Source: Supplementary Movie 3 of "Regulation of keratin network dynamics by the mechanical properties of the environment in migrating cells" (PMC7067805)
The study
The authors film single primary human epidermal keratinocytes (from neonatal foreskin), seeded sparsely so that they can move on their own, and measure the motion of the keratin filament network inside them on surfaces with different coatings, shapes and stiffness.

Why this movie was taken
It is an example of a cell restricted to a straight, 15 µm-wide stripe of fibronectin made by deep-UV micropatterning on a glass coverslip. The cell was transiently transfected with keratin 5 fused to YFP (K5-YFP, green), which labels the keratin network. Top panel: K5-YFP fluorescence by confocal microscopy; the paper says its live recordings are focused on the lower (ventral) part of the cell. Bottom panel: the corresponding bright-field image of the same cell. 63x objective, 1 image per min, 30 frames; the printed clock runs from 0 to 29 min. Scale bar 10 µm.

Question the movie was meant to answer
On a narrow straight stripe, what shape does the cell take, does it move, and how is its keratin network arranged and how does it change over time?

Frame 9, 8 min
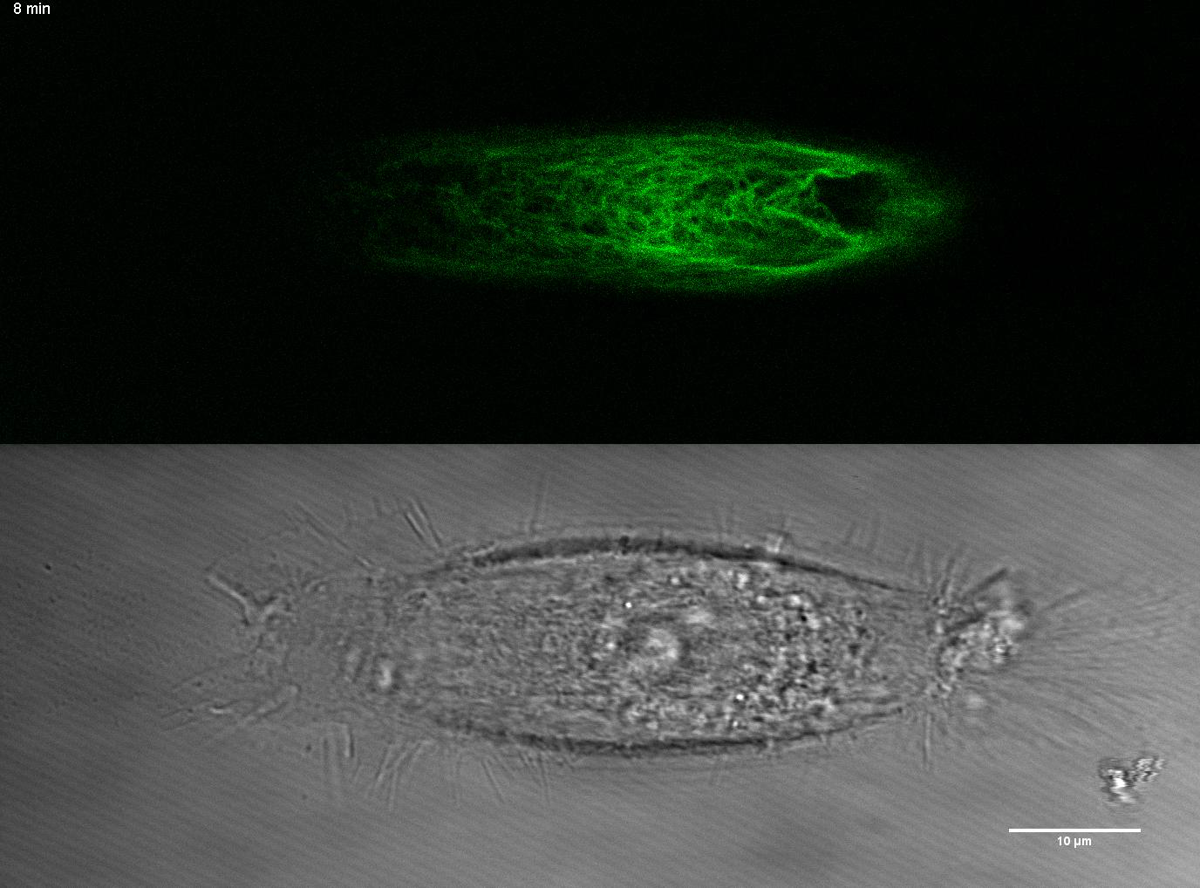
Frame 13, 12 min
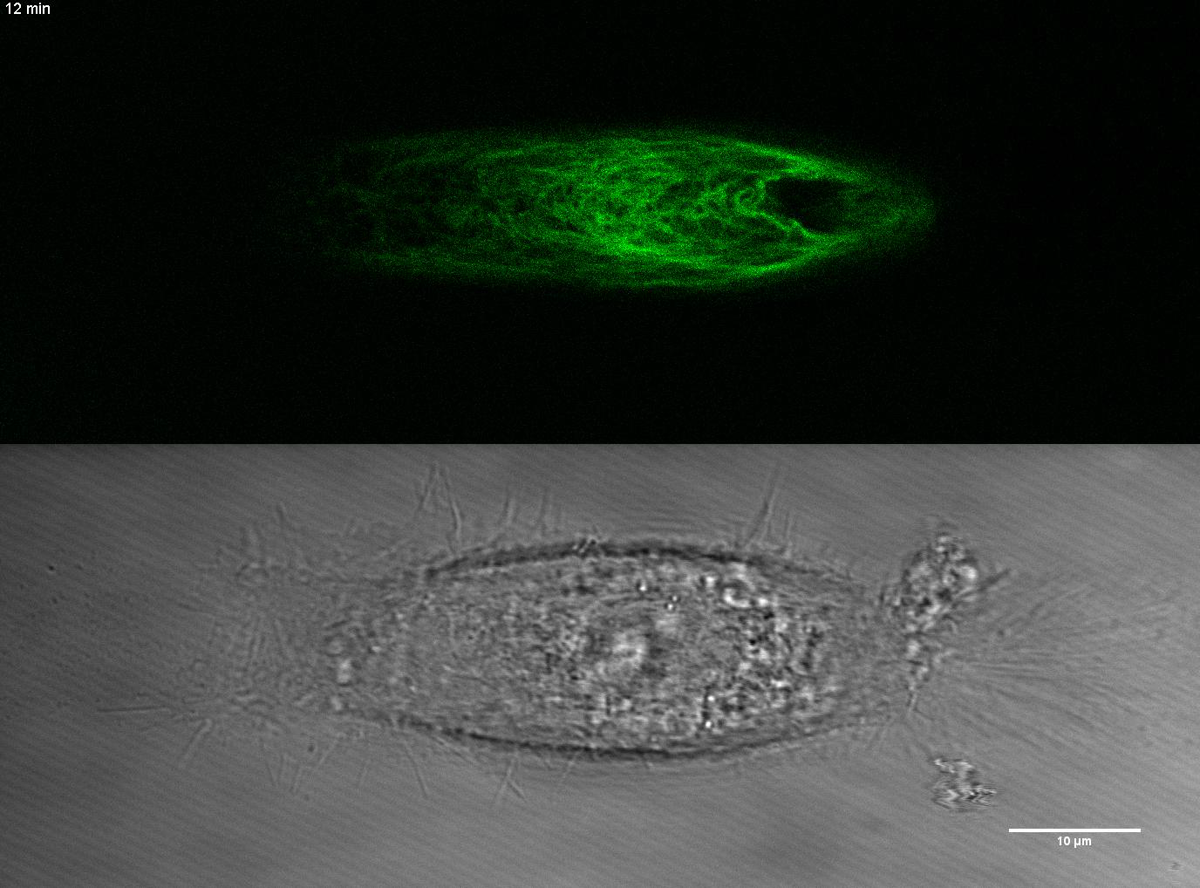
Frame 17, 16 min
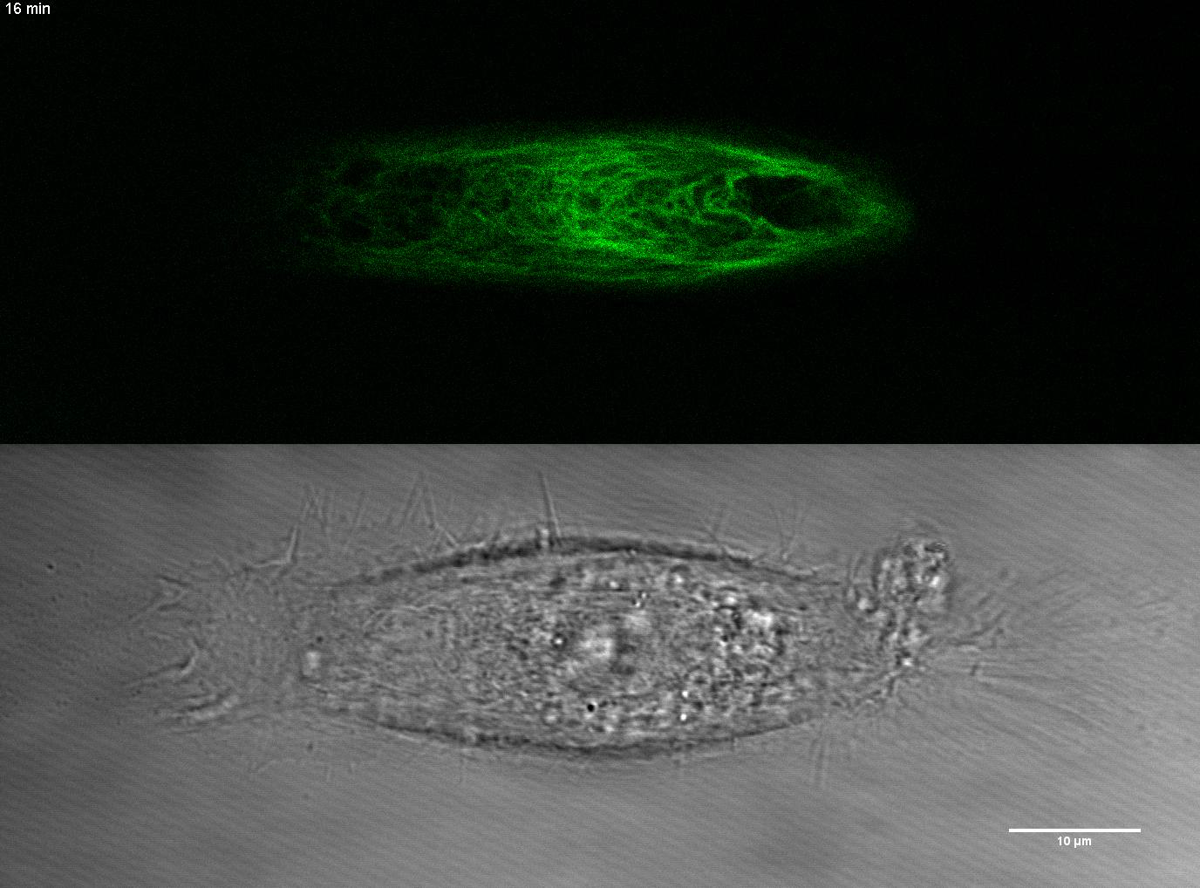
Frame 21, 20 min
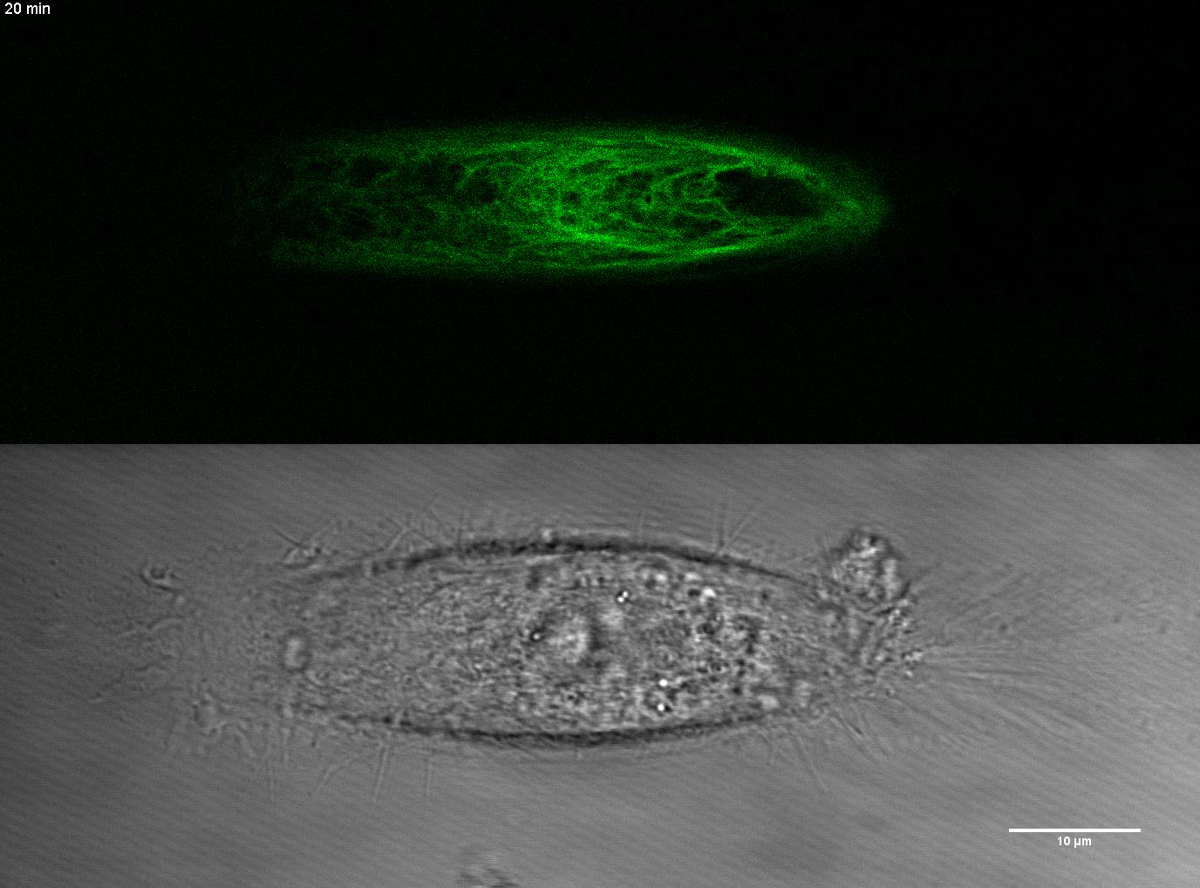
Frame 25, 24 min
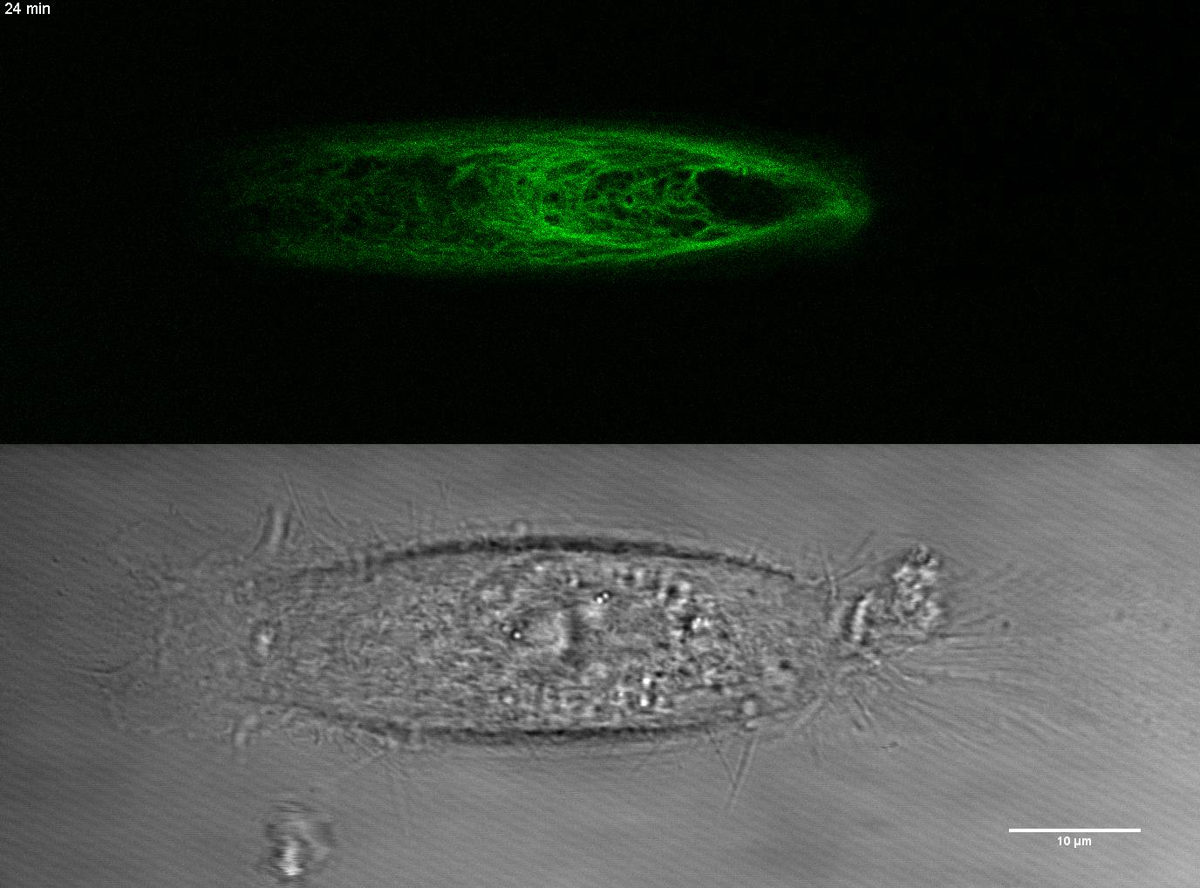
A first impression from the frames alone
Rounded keratin gaps stay fixed to the coverslip as the cell body advances toward them. Seen: rounded gaps bordered by K5-YFP arcs open toward the lamella from about 8 min, are clearest at 14-16 min, hold their place on the coverslip and give way to finer mesh by 24 min. Inference: because they do not travel with the cell, they may mark something bound to the substrate, such as keratin-poor adhesion or actin-rich sites ringed by anchored filaments. Established for other keratinocytes: keratin anchors at hemidesmosomes, which are spatially separate from focal adhesions. Vesicles pressing on the ventral network are an alternative.

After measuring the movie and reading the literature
Keratin holes stay put in slow front mesh
In one skin cell crawling along a stripe, two round holes about 2.5 µm wide in the keratin mesh stayed almost still on the glass, but the mesh around them was also slow, so their stillness alone does not show that they mark something stuck to the glass.

What could not be tested comes first. This cell carries no adhesion, actin or membrane label, so neither the content of the holes nor the anchor of the mesh can be shown. Fig. 4, Fig. S6 and the other supplement images were not opened.

The holes are real, in one cell. Two clear ones, 2.4 and 2.7 µm wide, have centres close to the level outside the cell. They drift by +0.02 and +0.04 µm/min while the nucleus advances at 0.52 µm/min. Retraction fibres drift by a similar small amount, so the holes are nearly fixed on the glass. One lasts from about 8 to 22 min, the other to the end. They do not open in finished mesh: their centres stay empty while keratin around them brightens. The statement that they are gone by 24 min is only partly right.

Does fixity point to something bound to the glass? Not by itself. Early on, mesh at that position moves at about 0.03 µm/min, and speed rises smoothly toward the nucleus. Windows on and off the holes overlap in speed. Any feature in that mesh would have looked fixed. But some measurements go the other way. On-hole windows are stiller in two of three periods. In frames 16-26 the mesh at that x moves about 10 px, while one hole shifts +1.5 px and the other -6 px. Uneven filling can shift a hole's centre, so this is not proof, but an extra hold at one of the two holes stays open.

Slow front mesh was seen in both other movies measured, 2 of 2: Movie 1, with slight backward motion at the far front, and Movie 2, where the one hole tracked moved about as fast as its mesh.

What keeps the spots empty is unknown. In Movie 4, one other cell with smaller holes, actin in holes did not differ from shifted positions after bleed correction, without a positive control. A bright body passes near one hole and travels on, yet bright-field texture stays high there; the other hole has ordinary texture.

The paper reports retrograde keratin flow in the cell's frame, which is the same motion seen from the cell, and proposes hemidesmosome anchorage. A later paper shows keratin forming at new integrin beta4 clusters at the leading edge. The group's 2019 study of adhesion treadmilling could not be opened. Holes were not found in the parts read. Imaging keratin with integrin beta4, paxillin and actin on stripes would decide.

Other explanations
1. A glass-bound, keratin-excluding site (adhesion or actin-rich) in the hole. For: A lags its mesh in frames 16-26. Against, weakly: in Movie 4 (1 other cell, open glass, holes 1.2-1.6 µm, 10-15 holes in each of 6 frames) bleed-corrected LifeAct in holes equals the shifted-position null (fraction of null >= observed 0.13-0.56); actin was slightly above the null mean in 5 of 6 frames, all within 1 sd. No positive control was run, and paxillin or beta4 is not imaged. About 0.2.
2. Vesicle or organelle pressing on the mesh. For: bright-field texture at B is at the 71st-95th percentile in frames 11-21, and a bright body lies close by. Against: that body moves about 445 to 300 px in 16 min while B stays; A has ordinary texture (10th-65th percentile). Movie 2 has round vesicles near, not clearly in, its hole. About 0.1 overall; higher for B alone.
3. Ventral mesh lifted out of the focal plane. No z data; untested. About 0.1.
4. Stage drift. Rejected: fibres drift little and the rest of the mesh moves.
5. Noise. Rejected for A and B: depth and 10-20 frame persistence.

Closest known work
Nearest opened: PMC7067805 (source): same cell type and movie; retrograde keratin flow in the cell frame and separate anchorage proposed. Left as new: the holes, their build-up by rim filling, and their near-fixity on the glass, in one cell.
PMC7924876 (passages opened): in migrating HaCaT cells at a wound edge, keratin forms at new integrin beta4 clusters at the leading edge and then joins the network. Same: keratin built at the front. Differs: no holes in the passages seen; cell line and wound edge.
PMC4805305 (passages): larger keratin mesh without plectin, A431 cells; no persistent holes in the passages seen.
PMC9131083 (passages): mesh segment length unchanged between fibronectin and laminin-332; no holes in the passages seen.
Not opened: Pora et al. 2019, J Invest Dermatol, title seen in reference lists, not returned by search 33; 'Hemidesmosomes and Focal Adhesions Treadmill as Separate but Linked Entities during Keratinocyte Migration'. It may be closer than all of these. PMC7041714 is not in the collection.

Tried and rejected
First Movie 4 test gave LifeAct strongly low in holes (-0.36 to -0.39, null near 0). Dropped: red bleeds into green (slope 0.10, r=0.96 in keratin-free fibres), and after correcting bleed and tightening the mask the effect vanished. Bright-field background template matching for drift gave scattered values and was replaced by retraction-fibre correlation, which is itself reliable only near frames 13-28. Tracks before frame 10, track C after frame 16 and the first Movie 2 track point wander and are not used. 'The holes move exactly as their mesh' was dropped on rechecking A against the mesh in frames 16-26. 'All front mesh is at rest' was also narrowed: the far front moves slightly backward in Movie 1 (+1.0 px/min at y 170) and some streaks do so in the main movie.

